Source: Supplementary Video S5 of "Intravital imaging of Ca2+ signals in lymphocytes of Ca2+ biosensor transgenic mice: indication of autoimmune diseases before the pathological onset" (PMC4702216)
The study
The authors made transgenic mice that express the FRET calcium indicator YC3.60 only where Cre is active, and used them to image calcium in lymphocytes inside living animals.

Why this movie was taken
It is part of the basic description of B cells in lymphoid organs, here the bone marrow, where B cells originate. The mouse is YC3.60flox/CD19-Cre, so the indicator is in B cells; it was anaesthetised and not immunized. The marrow was viewed through exposed skull bone by two-photon microscopy (840 nm excitation). The single panel is a ratiometric YFP/CFP image; a higher ratio means higher calcium. There is no colour key in the frames; in such rainbow displays warmer colours usually mean a higher ratio. The blue areas at the edges are not identified. One image every 10 s; the clock runs from 00 to 10:30 (min:s). Scale bar 25 µm. The legend mentions arrows on some cells.

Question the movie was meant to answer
How do B cells in the marrow of a living mouse behave over about ten minutes, and does their calcium level change?

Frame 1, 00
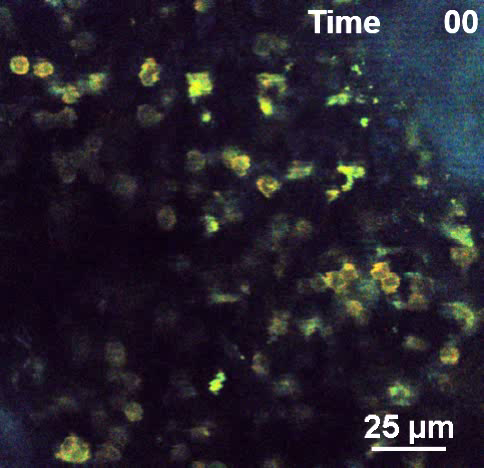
This is living skull marrow, where B-lineage cells develop among stromal cells and sinusoids before leaving through the blood. CD19-Cre begins acting early in this lineage, so the labelled cells may range from pro-B cells to recirculating mature B cells, and this indicator cannot tell the stages apart. In YC3.60, calcium-bound calmodulin folds onto the M13 peptide, bringing CFP and YFP closer and raising the YFP/CFP ratio. In B cells generally, signalling through the B-cell or pre-B-cell receptor releases stored calcium and opens store-operated channels; chemokines can also raise calcium. With no immunization, the movie asks what calcium and movement look like at baseline.

At the start, many round cells about 6–7 µm across lie singly or in small clusters. Several show a rim around a dimmer centre, as expected of a lymphocyte whose large nucleus leaves a thin shell of indicator-filled cytoplasm. Clustered round cells tend to show a higher ratio than the irregular bright bodies, some of which may be autofluorescent myeloid cells rather than B cells. Faint cells probably lie out of focus. The unidentified edge signal could be second-harmonic light from bone collagen. One frame cannot separate steady differences in ratio from transient calcium rises, or show which cells move.

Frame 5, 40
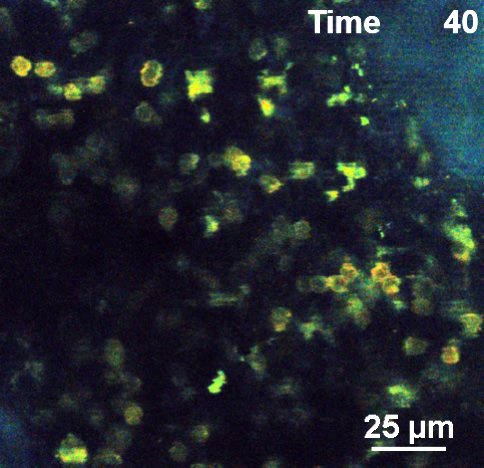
The labelled cells mostly hold their places over these 40 s, and their calcium is steady with one clear exception. In a touching pair of faint cells just below the row farthest from the bone, the outer cell's YFP/CFP ratio rises at 00:30 by roughly 40% and has come most of the way back by 00:40, while its partner and the brighter neighbours do not follow. A rise and fall this quick fits release from ER stores and pumping, inside one cell.

The round cells in the clusters stay in contact and shift by less than about 1 µm, whereas B cells crawling through lymph node follicles typically cover several micrometres in this time. B-lineage cells can crawl in this tissue too: in calvarial marrow their movement depends on CXCR4 and on α4β1 gripping VCAM-1, and they round up when that grip weakens [PMC4537204]. These round, settled cells may therefore be receiving little migratory drive, though none of those molecules is labelled. The clustered cells keep their higher ratio throughout, so it looks like a sustained level; raised resting calcium or a difference in indicator or background would both fit.

Near the bone-side edge, an elongated body gives way step by step to a rounder outline about 4 µm away, perhaps a cell crawling and rounding up, perhaps a neighbour coming into focus.

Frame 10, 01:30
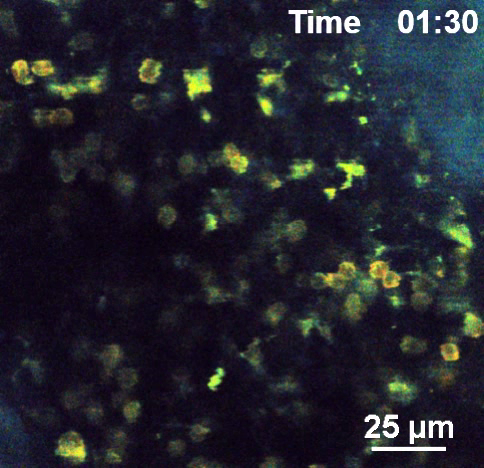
The B-lineage cells still behave as a settled population, keeping their neighbours without a coordinated calcium rise, but one of them fires again. The outer cell of the faint pair below the row farthest from the bone, which rose at 00:30, shows a second high YFP/CFP ratio at 00:50 and is back near its starting level by 01:00. Two pulses 20 s apart in the same cell suggest stores that empty and refill quickly; the trigger is not labelled.

Both bone-side clusters hold their contacts, and their brightest cells keep a relatively high ratio. With this persisting to 90 s it is clearly unlike the faint cell's pulses, so a sustained difference in calcium, or in indicator or background signal, still fits.

Holding position does not make the cells rigid. In the separate pair far from the bone edge, one cell lengthens while staying beside its partner, and the row below loses its distinct round outlines. Local actomyosin remodelling could do this, but so could a slight change in optical section. Likewise, the high-ratio patch touching the irregular bone-side body gives way to a faint elongated signal, perhaps because a cell stretches, moves out of the plane or is replaced by another; a calcium fall cannot be inferred.

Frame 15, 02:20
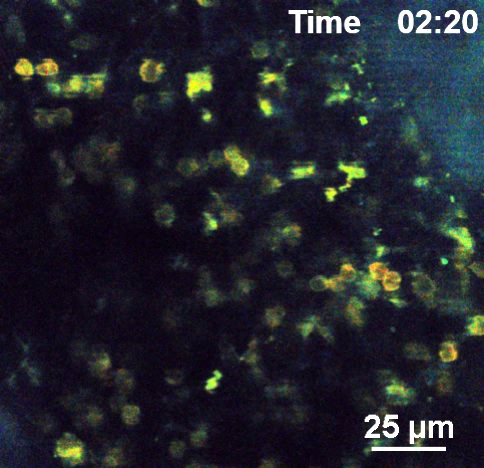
The B-lineage cells remain settled while one of them keeps firing. The outer cell of the faint pair below the row farthest from the bone has a third brief rise in YFP/CFP ratio at 01:50 and is down again by 02:00. Its partner, still touching it, stays low, so the pulse belongs to one cell and does not pass through the contact. The gap of about a minute since its last pulse is longer than the 20 s before it, so the firing is irregular rather than clocked.

Elsewhere, outlines keep changing. In the brighter pair far from the bone, the cell that had lengthened becomes rounder again beside its partner. Reversible cortical actomyosin tension could explain this, though small depth shifts remain possible. Beside the tight bone-side pair, two faint cells gradually give way to one outline about 8 µm across; one cell has probably shifted or spread as its neighbour left the plane, and fusion is unlikely.

The tight pair keeps its high ratio, while a sharply outlined cell at the far end of the adjoining cluster stays lower. Touching cells therefore do not share one calcium level here either, though low signal and background could exaggerate the difference. No calcium wave spreads between them.

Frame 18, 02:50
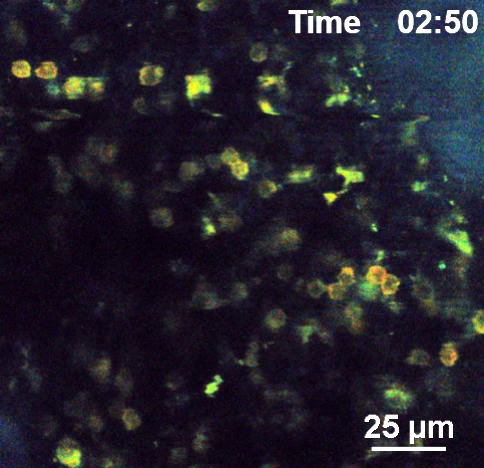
The B-lineage cells keep their neighbours and their individual calcium levels, with no visible transient in these 30 s; even the repeatedly firing faint cell is quiet. The tight bone-side pair holds its high ratio, and the cell at the far end of the adjoining cluster stays lower although it still sits against higher-ratio cells. This stability argues for cell-by-cell set points or fixed indicator and background differences rather than signals passed by contact.

Within that cluster, the middle cell resolves by 02:40 from a slanted smear into a round rim, probably by settling or rounding beside its neighbours, though a small depth shift would do the same. The large outline beside the tight pair meanwhile becomes fainter and less distinct, consistent with one cell sinking out of the plane.

Several separate cells at one level flatten into thin streaks together at 02:50, which is tissue motion during the scan, perhaps a breath, not cell stretching. My earlier suggestion of actomyosin-driven lengthening and re-rounding is therefore less secure.

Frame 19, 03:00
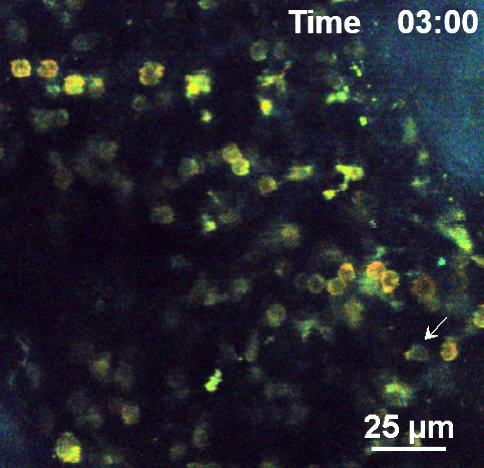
The B-lineage cell marked by the authors' arrow is becoming polarised: its oval body now tapers into a brighter tip about 2 µm long, facing away from its high-ratio neighbour. The taper was already faint at 02:50 and the body has barely moved, so this could be an early step toward crawling, with actin pushing out a leading edge or actomyosin gathering a rear uropod. Direction of travel will decide which. The tip also shows a higher ratio than the dim body, but in so few pixels a local calcium rise is not secure.

Elsewhere the settled cells hold their contacts and show no shared calcium rise. The streaked cells are round again within one frame, which confirms tissue motion. The large outline beside the tight pair returns with a clear rim and a higher apparent ratio. It had therefore not left the plane for good, as I suggested, and since it brightened as it refocused, a calcium increase remains uncertain.

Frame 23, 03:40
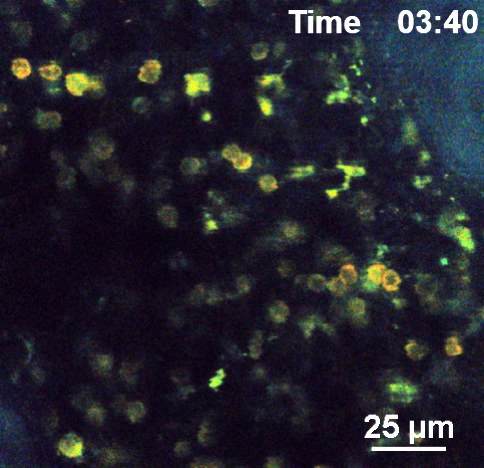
The arrowed B-lineage cell fires a strong, brief calcium transient. Its YFP/CFP ratio is still low at 03:10, about doubles at 03:20, highest at the tapered end, and has largely fallen back by 03:30, while the neighbour beside it holds steady. A rise within one 10 s interval and a fall in the next fits release from ER stores followed by SERCA and plasma-membrane pumping; tonic pre-BCR or BCR signalling, or a chemokine, could trigger it, but neither is visible here. The cell stays put and looks rounder by 03:40, so the taper has not led to crawling as I suggested.

Other cells fire on their own schedules. Deeper in the marrow, a faint cell in the loose group far from the bone nearly doubles its ratio at 03:10 alone. In the faint pair below the far row, which has pulsed before, the two outlines close up into one as the ratio climbs at 03:20, peaks at 03:30 on the outer side and drops by 03:40, so probably the same outer cell has fired again. The large outline beside the tight pair loses its high ratio by 03:10, making a brief calcium rise there at 03:00 more plausible. The clusters keep their sustained ratios, so the transients are sporadic and cell-autonomous, not a shared wave.

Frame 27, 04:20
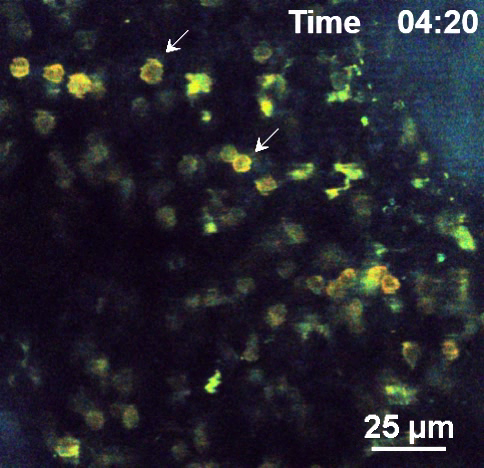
The B-lineage cells remain settled, and this stretch is quieter than the last. The merged faint pair below the far row has one more modest rise at 03:50, 20 s after its previous peak, and is back to a low ratio by 04:10; this looks like the same cell firing in short groups. In the central pair, now arrowed, the marked cell is the brighter of the two, but both keep ordinary, steady ratios through 04:20. The newly arrowed single cell far from the bone is also steady, with no spike yet.

The cell below the bone-side clusters that fired at 03:20 now changes shape: it narrows from an oval into a teardrop between 04:00 and 04:20. The shape lasts several frames, so cortical remodelling, perhaps with a uropod or protrusion forming, is likelier than scan motion. It comes 40–60 s after the calcium pulse, which could have helped drive contraction, but one sequence cannot show that. Its ratio stays low meanwhile, and its body barely advances, so this is polarisation without established crawling. The tight bone-side pair holds its high ratio, and still no calcium wave spreads.

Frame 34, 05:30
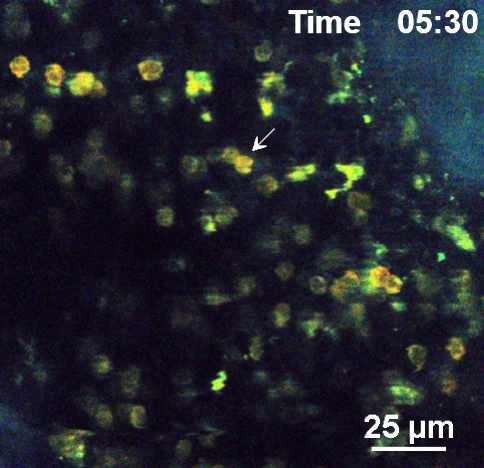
Calcium transients recur in single marrow B cells. The arrowed cell of the central pair fires at 04:30, is back near its starting ratio by 04:40, then fires again at 05:20 and has mostly recovered by 05:30. Its touching partner does not spike with it, so each pulse is private to the cell. Recurrence suggests repeated ER release with store refilling between pulses, probably driven by tonic receptor or chemokine signalling, which is not labelled here. Whole-cell changes without a lasting shift in focus make a depth artefact unlikely.

The arrowed single cell has a longer transient: its ratio is already raised across the cell at 04:50, highest at 05:00, lower at 05:10 and near its starting level by 05:20. About 30 s of raised calcium, against a single frame for each central-pair pulse, could mean that store-operated entry prolongs the release, or that clearance is weaker.

Neither cell crawls away. The teardrop cell regains a rounder body but by 05:20–05:30 trails a thin process from its narrow end, probably a uropod or an adhesive tether. It shifts about 2 µm together with its neighbours, so the tissue moved, not the cell.

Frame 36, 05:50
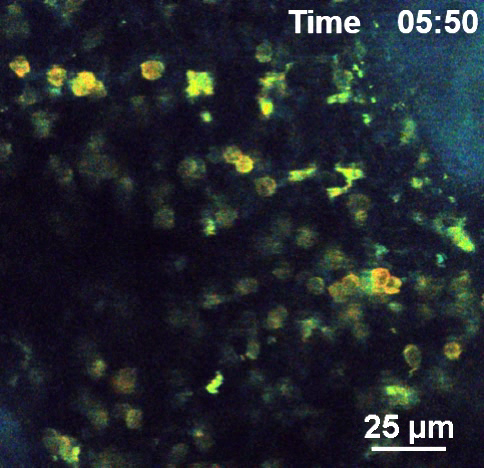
The marrow B cells stay settled while brief calcium rises keep appearing in different cells. A small faint cell below the row farthest from the bone, next to the single cell that fired at 05:00, shows a much higher YFP/CFP ratio only at 05:40 and is low again by 05:50, while its neighbours do not change with it. The whole visible profile changes for one frame and then recovers, so a real pulse is likely even at this low signal. A large cell near the opposite edge, about 8 µm across, then rises at 05:50. This could be the start of store release, but a shift into focus fits too. The previously arrowed cell of the central pair brightens modestly, with no clear third pulse. The tight bone-side pair keeps its high ratio.

The teardrop cell still carries its thin, bent process, about 2–3 µm long, in all three frames, so it is a stable structure rather than a scan streak. A uropod or an adhesive tether remains the likely reading. Its calcium stays low throughout. Its body shifts about 1.5 µm along with nearby cells, so tissue drift, not crawling, explains the displacement.

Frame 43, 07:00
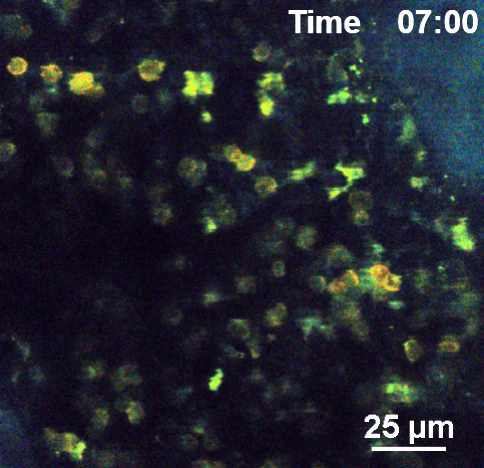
The marrow B cells keep producing private calcium transients. The large cell near the opposite edge has already dropped to a lower YFP/CFP ratio by 06:00, so its rise at 05:50 was probably a short pulse. Beside the tight bone-side pair, where the large outline brightened at 03:00, a faint cell rises slightly at 06:20, returns to its starting ratio at 06:30 and rises strongly at 06:40 before falling by 06:50. The return at 06:30 argues for two closely spaced pulses rather than one prolonged event, much like the paired firing seen in other cells; cells overlap here, so a second source or drift through focus cannot be excluded. A hazy patch nearer the bone edge also rises at 06:10 alone, less securely. The tight pair keeps its high ratio throughout, so no wave spreads.

The teardrop cell loses its thin process by 06:20 while its body stays put. Retraction of a uropod or tether is likely, though the process may have left the plane. Its neighbour flattens from round to squat at 06:50–07:00, through either cortical remodelling or a depth shift. Neither cell starts crawling, so shape change and migration remain uncoupled here.

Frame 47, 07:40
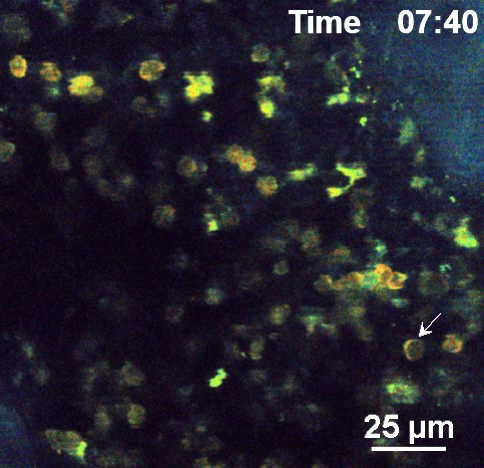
The former teardrop B cell, now arrowed, fires a clear private calcium transient, its second: this is the same cell that fired at 03:20, just over four minutes earlier. Its YFP/CFP ratio stays near its starting level through 07:20, jumps across most of the cell at 07:30 and is nearly back by 07:40. As at 03:20, the ratio is highest along the side facing away from its neighbour, so the release or entry sites may be concentrated there, though one frame cannot show where the rise began. The neighbour shows no matching rise, and the outline stays in focus, so a real calcium pulse is much likelier than a depth shift. Probably ER stores empty briefly and SERCA and plasma-membrane pumps then clear the calcium, but at one frame per 10 s the true peak and duration are unresolved, and the trigger is unlabelled.

The pulse comes about a minute after the thin process disappeared and does not start crawling within the next frame; the cell only looks rounder. Its squat neighbour also regains a fuller outline, so that flattening was reversible or a passing change of optical section. The tight bone-side pair stays in contact at its high ratio, and no wave spreads to it.

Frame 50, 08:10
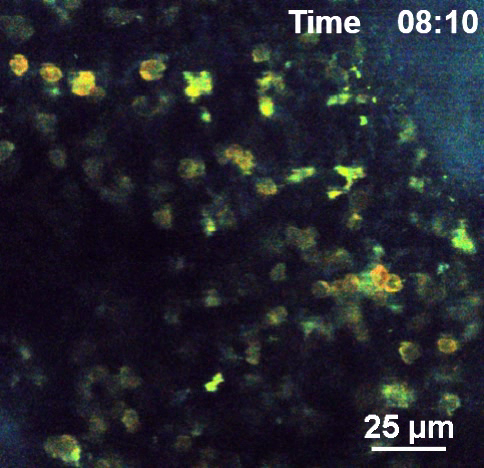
The formerly arrowed B cell has settled back to its resting calcium: its YFP/CFP ratio stays low from 07:40 to 08:10, with no further pulse. That supports a brief release that pumps cleared quickly, rather than the start of sustained entry. Its two pulses were just over four minutes apart, so 30 s of quiet says little about when it might fire again; the central-pair cell took about 50 s, and the faint far cell as little as 20 s, so cells differ widely in their intervals.

Its outline becomes more angular, with a blunt corner on the side away from its neighbour, probably from cortical actomyosin remodelling. It does not crawl: it shifts about 1.5 µm together with its neighbour and the bone-side cluster, so the tissue drifted. The tight pair keeps its contact and high ratio.

A rimmed cell about 6–7 µm across appears beside the irregular body below this pair at 08:10, just after scan motion smeared that region at 08:00. A faint outline was already there at 07:50, so it most likely rose into the optical plane; migration or a calcium rise cannot be claimed.

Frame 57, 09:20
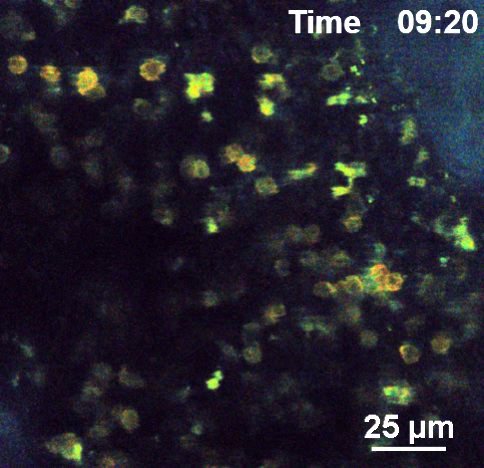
A faint marrow B cell deep in the field, far from the bone, fires a strong calcium transient: its YFP/CFP ratio is low at 08:40, about doubles across the whole cell at 08:50 and is back by 09:00, while the cells around it stay unchanged. Its round outline holds, so this is a real pulse rather than a change of focus. It sits about 8 µm from where a cell of this group fired at 03:10 and may be that cell, slowly displaced. In the central touching pair there is no clear calcium event; one cell's outline sharpens by 09:20 without a lasting rise in its ratio. The tight bone-side pair keeps its contact and high ratio.

Two cells probably crawl. Beyond the row farthest from the bone, a faint irregular cell resolves into a bright body with a tapered tail and shifts about 5 µm away from the tail while the row stays put, as a cell with a trailing uropod would. The rimmed cell that appeared at 08:10 holds until 08:30, then slides about 8 µm past the irregular body by 09:20, fading as it goes. Steady displacement in one direction fits a cell crawling obliquely out of the plane better than a simple depth shift.

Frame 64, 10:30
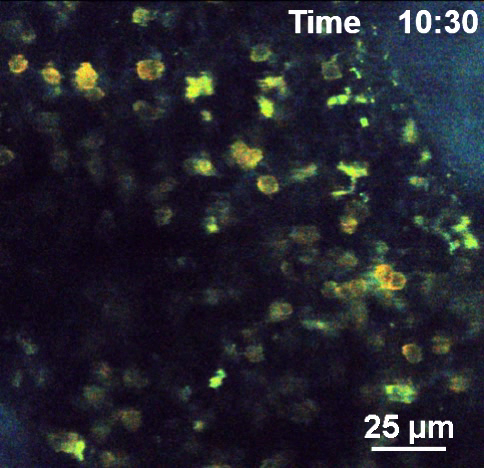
The marrow B cells end the movie as they began: mostly settled, with no shared calcium rise and, in this last stretch, no clear single-cell spike. The central touching pair keeps its contact and moves together by about 2 µm while the single cell below stays where it was; the gap between the two bodies closes by only about half a micrometre, so their outlines overlap slightly more. The pair may be creeping as a unit, or the tissue around it may be giving way. Both cells hold similar, steady ratios. The single cell below gains a sharper rim, but its ratio stays within its earlier range, so better focus is enough to explain it.

The tailed cell beyond the far row continues about 2 µm in its earlier direction while the row stays put, and its tail is no longer distinct. That strengthens slow crawling with uropod retraction over a depth shift.

The tight bone-side pair stays together at its high ratio. Over ten minutes, then, baseline signalling here is mostly brief, private pulses in settled cells, superimposed on steady cell-to-cell differences of unresolved origin.

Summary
In unimmunized skull marrow, B-lineage cells sit singly or in small clusters, and most keep their neighbours from 00 to 10:30, with small shifts largely shared with the tissue, while their outlines change. YC3.60 reports cytosolic calcium as a YFP/CFP ratio. Against steady cell-to-cell ratio differences, individual cells show brief rises, and several fire repeatedly. The teardrop cell below the bone-side clusters fires at 03:20 and 07:30, the central-pair cell at 04:30 and 05:20, and a faint cell of a touching pair far from the bone at 00:30, 00:50, 01:50 and probably 03:30. The single cell far from the bone stays raised for about 30 s from 04:50. Other faint cells pulse once, at 03:10, 05:40 and 08:50. Touching partners do not fire with them, and no wave spreads. Such rises fit ER release and rapid pumping, perhaps triggered by tonic pre-BCR, BCR or chemokine signalling, but the movie cannot identify the source. The tight bone-side pair stays high throughout. Two cells probably crawl: the tailed one, about 7 µm from 08:20 to 10:30, and a rimmed one near the bone side, about 8 µm from 08:30 to 09:20.

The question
The movie answers this largely. Most marrow B cells stay in place for ten minutes while changing shape, as comparing 00, 02:50, 07:40 and 10:30 shows, and only a few move a cell length. Calcium does change, as short, private rises in a minority of cells from the first minute onward, best seen at 00:20–01:00, 03:10–03:30, 04:20–04:40, 04:40–05:20, 07:20–07:40 and 08:40–09:00. In these pulses the ratio roughly doubles or less in most cells, while outlines stay in focus, so real calcium changes are likelier than depth shifts. Weaker events, such as 06:10 and 06:20, remain uncertain, because the display's overall tint varies from frame to frame. A single plane every 10 s blurs true duration and frequency, can miss pulses, and cannot exclude slow movement in depth. Developmental stage, trigger and absolute calcium are also unresolved.

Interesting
First, touching cells signal independently, and each firing cell has its own rhythm: two pulses 20 s apart in a faint cell, 50 s in the central-pair cell, over four minutes in the teardrop cell. Calcium is probably set by each cell's own receptors or stores rather than passed by contact. I am fairly confident of the independence, not the cause. Faster volumetric imaging with BTK or store-operated channel inhibitors would test it.

Second, the tight bone-side pair keeps a high ratio for over ten minutes. This could be raised resting calcium, perhaps from a niche or developmental stage, but indicator or background differences fit equally well; confidence is low. A calcium-insensitive YC3.60 control, stage markers and a stromal CXCL12 reporter would help.

Third, calcium pulses and polarity seem uncoupled from migration: the teardrop cell fires at 03:20, grows and loses a process, fires again at 07:30 and stays put, and the two crawling cells show no clear pulse. Confidence is moderate, since few cells show it. Strong adhesion need not be the reason. In calvarial marrow, B-lineage movement requires CXCR4 and α4β1 adhesion to VCAM-1, and weaker adhesion makes the cells rounder [PMC4537204], so these round, settled cells may instead lack migratory drive. Tracking shape, calcium and position in three dimensions, with stage markers and CXCR4 or α4β1 blockade, would separate these.

